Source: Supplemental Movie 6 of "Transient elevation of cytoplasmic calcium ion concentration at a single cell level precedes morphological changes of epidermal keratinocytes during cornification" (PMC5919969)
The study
The authors use two-photon microscopy in living, isoflurane-anaesthetised mice to follow cytoplasmic calcium in epidermal keratinocytes, the cells that differentiate from the basal layer up to the granular layer and then become the dead cornified layer.

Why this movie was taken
It is the time-lapse of the granular layer, the upper living part of the epidermis, in a steady state with no treatment. The site is most likely ear skin, as in the matching figure; the movie caption does not name it. The mice express the calcium sensor GCaMP3 systemically (green, brighter when cytoplasmic calcium rises). Red is autofluorescence; blue is second-harmonic signal from dermal collagen. The movie opens with a line drawing, not data, that labels hair follicles (circles) and hair shafts (long outlines); the shafts appear yellow in the images. Single panel. A printed clock (h:m:s) reads 04:00:00 in the last frame; the frame interval is not stated. Scale bar 50 µm.

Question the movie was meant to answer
How does calcium signal in granular-layer cells behave over a few hours, and how is it distributed among cells?

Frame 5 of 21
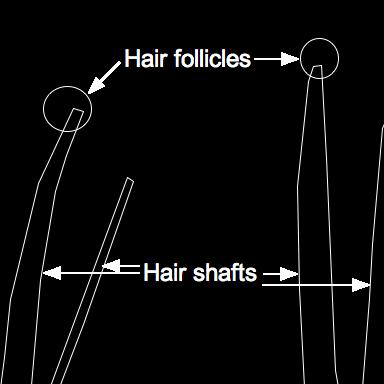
The tissue is living mouse epidermis, where keratinocytes leave the basal layer, rise through the spinous layer and flatten into the granular layer, the last living tier before cornification. Granular cells make keratohyalin and lipid-filled lamellar granules, and their tight junctions help seal the skin. From other work, calcium drives this differentiation: extracellular calcium is highest around the granular layer, and cytoplasmic calcium, fed by entry across the membrane and release from ER stores, influences granule secretion, transglutaminase cross-linking and probably the final step of cell death.

GCaMP3 will report cytoplasmic calcium in each cell, so the untreated sheet can show whether its cells share one steady level, flicker briefly, or rise one by one as they near cornification. Only a sustained rise confined to single cells would fit that last idea, and neighbours signalling together would instead suggest coupling.

The physiological state cannot be read yet, because this frame is a drawn map without calcium signal. It marks two follicle openings, each with an emerging shaft, plus two further shafts whose follicles are not marked. These dead, keratin-filled hairs lie over the interfollicular epidermis, so their autofluorescence should not be mistaken for keratinocyte calcium.

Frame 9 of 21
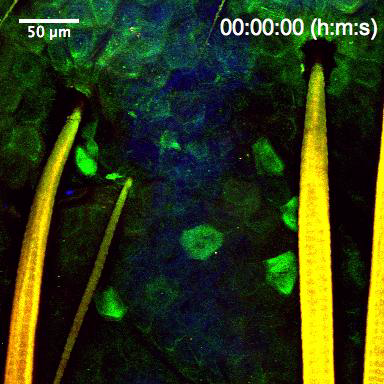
At the start of the clock, the granular layer is a calcium mosaic: about half a dozen keratinocytes hold high GCaMP3 signal while most cells around them stay near the dim baseline. The fully exposed bright cells are broad and polygonal, roughly 25-35 µm across, as expected of flattened granular cells; those beside the shafts and the left follicle show narrower outlines, 15-25 µm, partly because hairs cover them. The central one has a dimmer middle, fitting a cytoplasmic sensor largely kept out of the nucleus.

Most high cells stand apart between dim neighbours, which argues against a calcium wave spreading through coupled cells at this instant. The exception lies below the left follicle opening, where a very bright cell touches two weaker ones, so close neighbours can be high together. Each cell is probably raising calcium by its own entry or store release, perhaps as it nears cornification. A single time point cannot separate a lasting rise from a brief transient, and uneven sensor expression or depth could also contribute. The fainter, more even signal toward the follicle openings, mixed with collagen signal, may come partly from deeper cells.

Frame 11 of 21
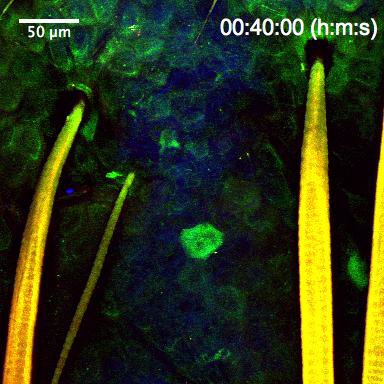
Individual granular keratinocytes are ending high-calcium episodes on their own schedules. The two cells beside the thick shaft and the bright cell below the other follicle opening have faded strongly by 20 minutes. The cell higher along the thick shaft and the one beside the thin shaft are still lit then but have faded to near background by 40. Meanwhile the central cell brightens and stays high throughout, and a cell between the two large shafts rises by 20 minutes and remains lit. Its neighbours do not follow, which strengthens the case for cell-autonomous control over a spreading wave.

The central cell's signal looks like a lasting rise, although 20-minute sampling could miss oscillations. Fading could mean that pumps restored low calcium, or that cornification destroyed or acid-quenched GCaMP3 as the cell died. I favour the latter, but the signal alone cannot prove death. A slight focus shift may contribute, but cannot easily explain opposite changes in different cells.

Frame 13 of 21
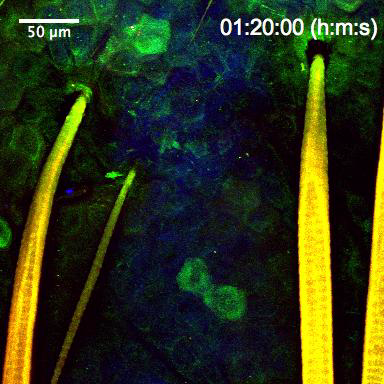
Granular keratinocytes keep handing over high calcium: individual cells end their episodes while others begin. The central cell, lit from the start through 40 minutes, keeps only a trace at 60, and the cell between the two large shafts, lit from 20 to 60 minutes, is nearly gone by 80. Both held calcium for at least 40 minutes, then lost most of their signal within one sampling interval. Such similar timing suggests a set program, and in other work the uppermost mouse granular cells hold high calcium for about 60 minutes before they acidify and cornify (PMC10744242). Death is still not shown here.

Two touching cells beside the vanished central cell, faint at 40 minutes, rise together by 60 and remain lit at 80, their dim centres fitting nuclear exclusion. This tempers the earlier cell-autonomous reading: neighbours can coincide, perhaps through local signalling, shared maturity or chance. The rise goes no further into adjoining cells, so there is still no sign of a wave. Distant cells also start, one beyond the left thick shaft, cut off by the limit of the field, by 60 minutes, and one near the left follicle opening by 80.

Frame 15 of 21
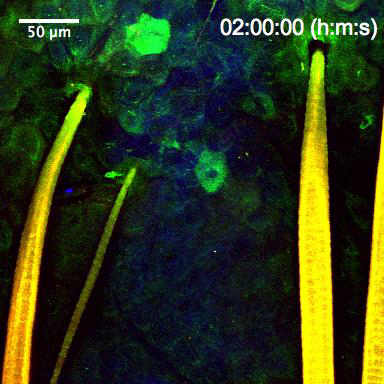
Granular keratinocytes continue their staggered high-calcium episodes, and the touching pair now ends almost as it began, together. Both cells are lit from 60 to 80 minutes and near background by 100, with only a trace in one, so each stayed high for at least 20 minutes and under an hour. The cell beyond the left thick shaft, lit since 60 minutes, holds its full signal through 100 and then falls to a faint outline by 120, another loss within one sampling interval. Shared onset and shared loss make local coordination or matched maturity more likely for the pair, though chance remains possible.

New episodes arise elsewhere: a cell about 50 µm from the thin shaft's base, toward the right follicle, lights by 100 minutes and intensifies by 120, when two fainter cells with dim centres also stand out. The cell near the left follicle opening climbs from moderate to intense by 100 minutes and stays there. Its centre was slightly dimmer at 80; now the signal is close to saturation, with a dim arc around the middle, so whether the sensor enters the nucleus cannot be judged.

Small bright rings about 10 µm across, too small for granular cells, appear beside the pair's site at 100 minutes and beyond the right shaft at 120. They may be another cell type, perhaps immune cells. No granular cell is seen dying yet.

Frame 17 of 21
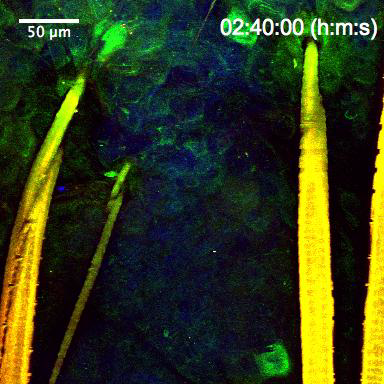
Granular keratinocytes keep replacing one another as the high-calcium cells, and two more bright episodes have closed with similar lengths. The intense cell near the left follicle opening, lit from 80 to 120 minutes, is gone by 140. The cell between the thin shaft's base and the right follicle, lit from 100 to 140, is nearly gone by 160. Each lasted between 40 and 80 minutes, strengthening the idea of a set program, probably terminal differentiation.

The second cell kept its dim centre at its last lit time point, so at this sampling the sensor was still largely excluded from its nucleus shortly before the signal was lost. Any nuclear breakdown would have to come in the last minutes or after the loss. The two fainter cells also vanish by 160, but movement of the skin in that frame could contribute by shifting depth.

Elsewhere, a cell low beside the right thick shaft and another between the follicles, on the right follicle's side, light by 140 and persist. A third ignites beside the left follicle opening by 160, next to the cell that had faded by 140. It rises at least 20 minutes after that cell was last lit, so they were never seen high together. Still no wave spreads.

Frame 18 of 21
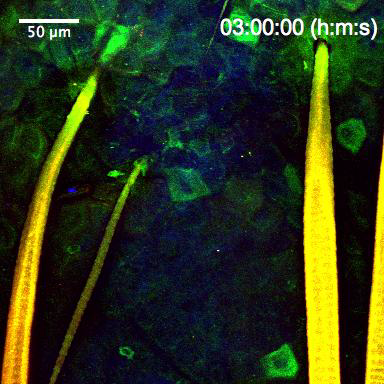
Granular keratinocytes keep recruiting new high-calcium cells while the established ones hold their level. Between 160 and 180 minutes two well-separated polygonal cells light up, one just beyond the thin shaft's tip and one beyond the right thick shaft, with a fainter cell along that shaft. The first is not the earlier cell relighting: it adjoins the place of the cell whose episode ended by 160, and that older cell stays dark. Neighbours of the new cells are dim too, so each is probably entering the state by its own entry or store release rather than through a wave, although a slow influence from the finished neighbour cannot be excluded.

The cell low beside the right shaft and the one on the right follicle's side have now stayed high since 140 minutes, at least 40 minutes, and the one by the left opening since 160. These sustained signals fit the episode length seen earlier.

The new cells' dim centres again suggest sensor kept out of the nucleus. They are only moderately bright, perhaps still rising. The skin has shifted again by 2-3 µm and more faint cell outlines show, so depth may contribute to these onsets and to the fainter losses at 160.

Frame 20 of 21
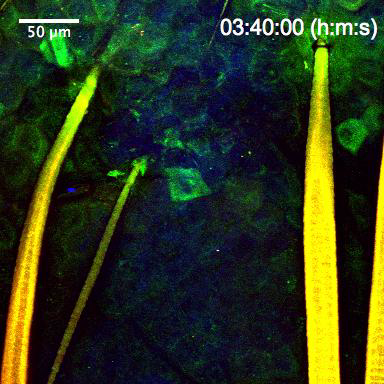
Granular keratinocytes close three high-calcium episodes almost together while others continue. The cell low beside the right shaft and the one on the right follicle's side, lit since 140 minutes, lose their signal by 200, giving lengths of 40-80 minutes again. The cell beside the left opening, lit from 160, also fades, while one across that follicle becomes intense by 200 and stays so. The fainter cell along the right shaft, lit at 180 and 200, drops by 220 after a shorter span of 20-60 minutes. The low cell leaves a faint outline with a dim centre at 200, weaker still by 220, so its signal drops before its shape is lost. Calcium clearance or sensor loss during cornification both fit.

The cells beyond the thin shaft's tip and right shaft persist for at least 40 minutes, both somewhat brighter by 220, so their onsets were probably real calcium rises rather than depth shifts. A fainter cell now lights against the one beyond the right shaft, at least 20 minutes after it. Such a lag is far slower than typical intercellular calcium waves, and fits matched maturity or slow local signalling.

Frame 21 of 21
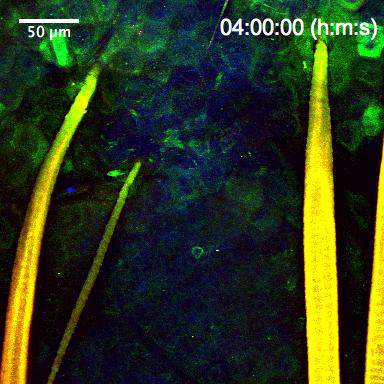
Granular keratinocytes end the four hours still turning over one by one. The cell beyond the thin shaft's tip and the one beyond the right shaft, both lit from 180 to 220 minutes, lose most of their signal by 240, again giving 40-80 minute episodes. Both leave a faint outline around a dim centre, so sensor signal collapses before the cell's shape disappears, as in the earlier low cell.

The touching neighbour of the second brightens strongly just as it fades, so a depth shift cannot easily explain both. Unlike the earlier pair that ended together, these two are out of phase, which favours separate clocks over shared calcium, though slow signalling from the first cell remains possible. Near the right follicle opening a cell goes from near baseline to intense within 20 minutes, while the one across the left opening stays high. A small ring about 10 µm wide appears within the old footprint of the central cell, three hours after that cell faded; it is too small to be a granular cell relighting.

The mosaic persists while its members change, probably reflecting scattered, staggered entry into cornification. No wave appears at this sampling, and death itself is never shown.

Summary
Granular keratinocytes are the last living tier of the epidermis, and they use calcium while preparing to become dead, cross-linked cornified cells. In this untreated skin, GCaMP3 shows that most of them sit at low cytoplasmic calcium while a few scattered cells hold high levels. At 0 minutes about half a dozen cells were high, and several of these faded by 20-40 minutes. The central cell stayed high through 40 minutes and kept only a trace at 60. A touching pair rose together at 60 and faded together by 100. Eight episodes with both ends visible were lit at three successive time points (for example 20-60, 60-100, 80-120, 140-180 and 180-220 minutes), which brackets them at 40-80 minutes; a few, mostly fainter, were lit at only two, giving 20-60. At 240 minutes new cells were high and the central region was quiet. The likely process is staggered entry into cornification, with calcium rising by entry or store release. In other work, the uppermost mouse granular cells hold high calcium for about 60 minutes at neutral pH and then acidify while calcium stays high (PMC10744242). The final loss here is therefore probably sensor failure in an acidifying cell rather than calcium clearance. Cell death was not seen.

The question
The movie answers this partly. It shows clearly that high calcium is confined to scattered single cells or occasional touching neighbours, and that its members change over hours while most cells remain low. Frame 11 shows the isolated central cell; only a trace is left in frame 12 and it is gone by frame 13. Frames 15, 18 and 21 each show a different set of high cells. Frames 12-14 show the touching pair rise and fade, and frames 18-21 show rises that end after 40-80 minutes. No wave spreads, but 20-minute sampling would miss fast waves, brief flickers or oscillations within an episode. GCaMP3 intensity also gives no absolute calcium level, and skin shifts change depth. The link to cornification is inferred here. The companion movie of granular cells, sampled every 3 minutes, supports it: a steadily bright cell loses its signal over about 6-9 minutes, loses its granular texture, and takes on the autofluorescence of the cornified layer.

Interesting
1. Small rings about 10 µm across, much smaller than granular cells, appear repeatedly, most clearly at 100, 120, 180, 200 and 240 minutes and more faintly at 60 and 160. Clear ones are absent from the same place 20 minutes before and after, where those frames exist. Most do not sit where a granular cell had just faded, which argues against remnants of cornifying cells, although the last lies where the central cell had been three hours earlier. They could be immune cells or their processes moving through the layer, or brief calcium rises in small cells. Confidence is low. An immune-cell label, a nuclear dye and faster z-stacks would separate these.

2. At least three cells, low beside the right shaft, beyond the thin shaft's tip and beyond the right shaft, kept a faint outline around a dim centre after their signal fell. The cytoplasm may acidify and quench GCaMP3 before the cell breaks down, or calcium may simply be cleared. Confidence is moderate for the order, low for the cause in this movie. A pH sensor, a calcium-insensitive reference protein and a membrane-integrity dye would test it.

3. One touching pair rose and faded together, whereas other close neighbours were out of phase: beyond the right shaft, beside the left follicle and beyond the thin shaft's tip, a cell lit as or after its neighbour's episode ended. Among 23 tracked episodes, seven pairs lay within 36 µm, where random placement predicts about seven, and close pairs were no nearer in onset time than shuffled ones. Coincidence of independent clocks is therefore enough to explain them, though so small a sample could hide weak coupling. Confidence is moderate that no strong coupling exists at this sampling. Many more tracked pairs, then gap-junction or purinergic-receptor block, would test this.

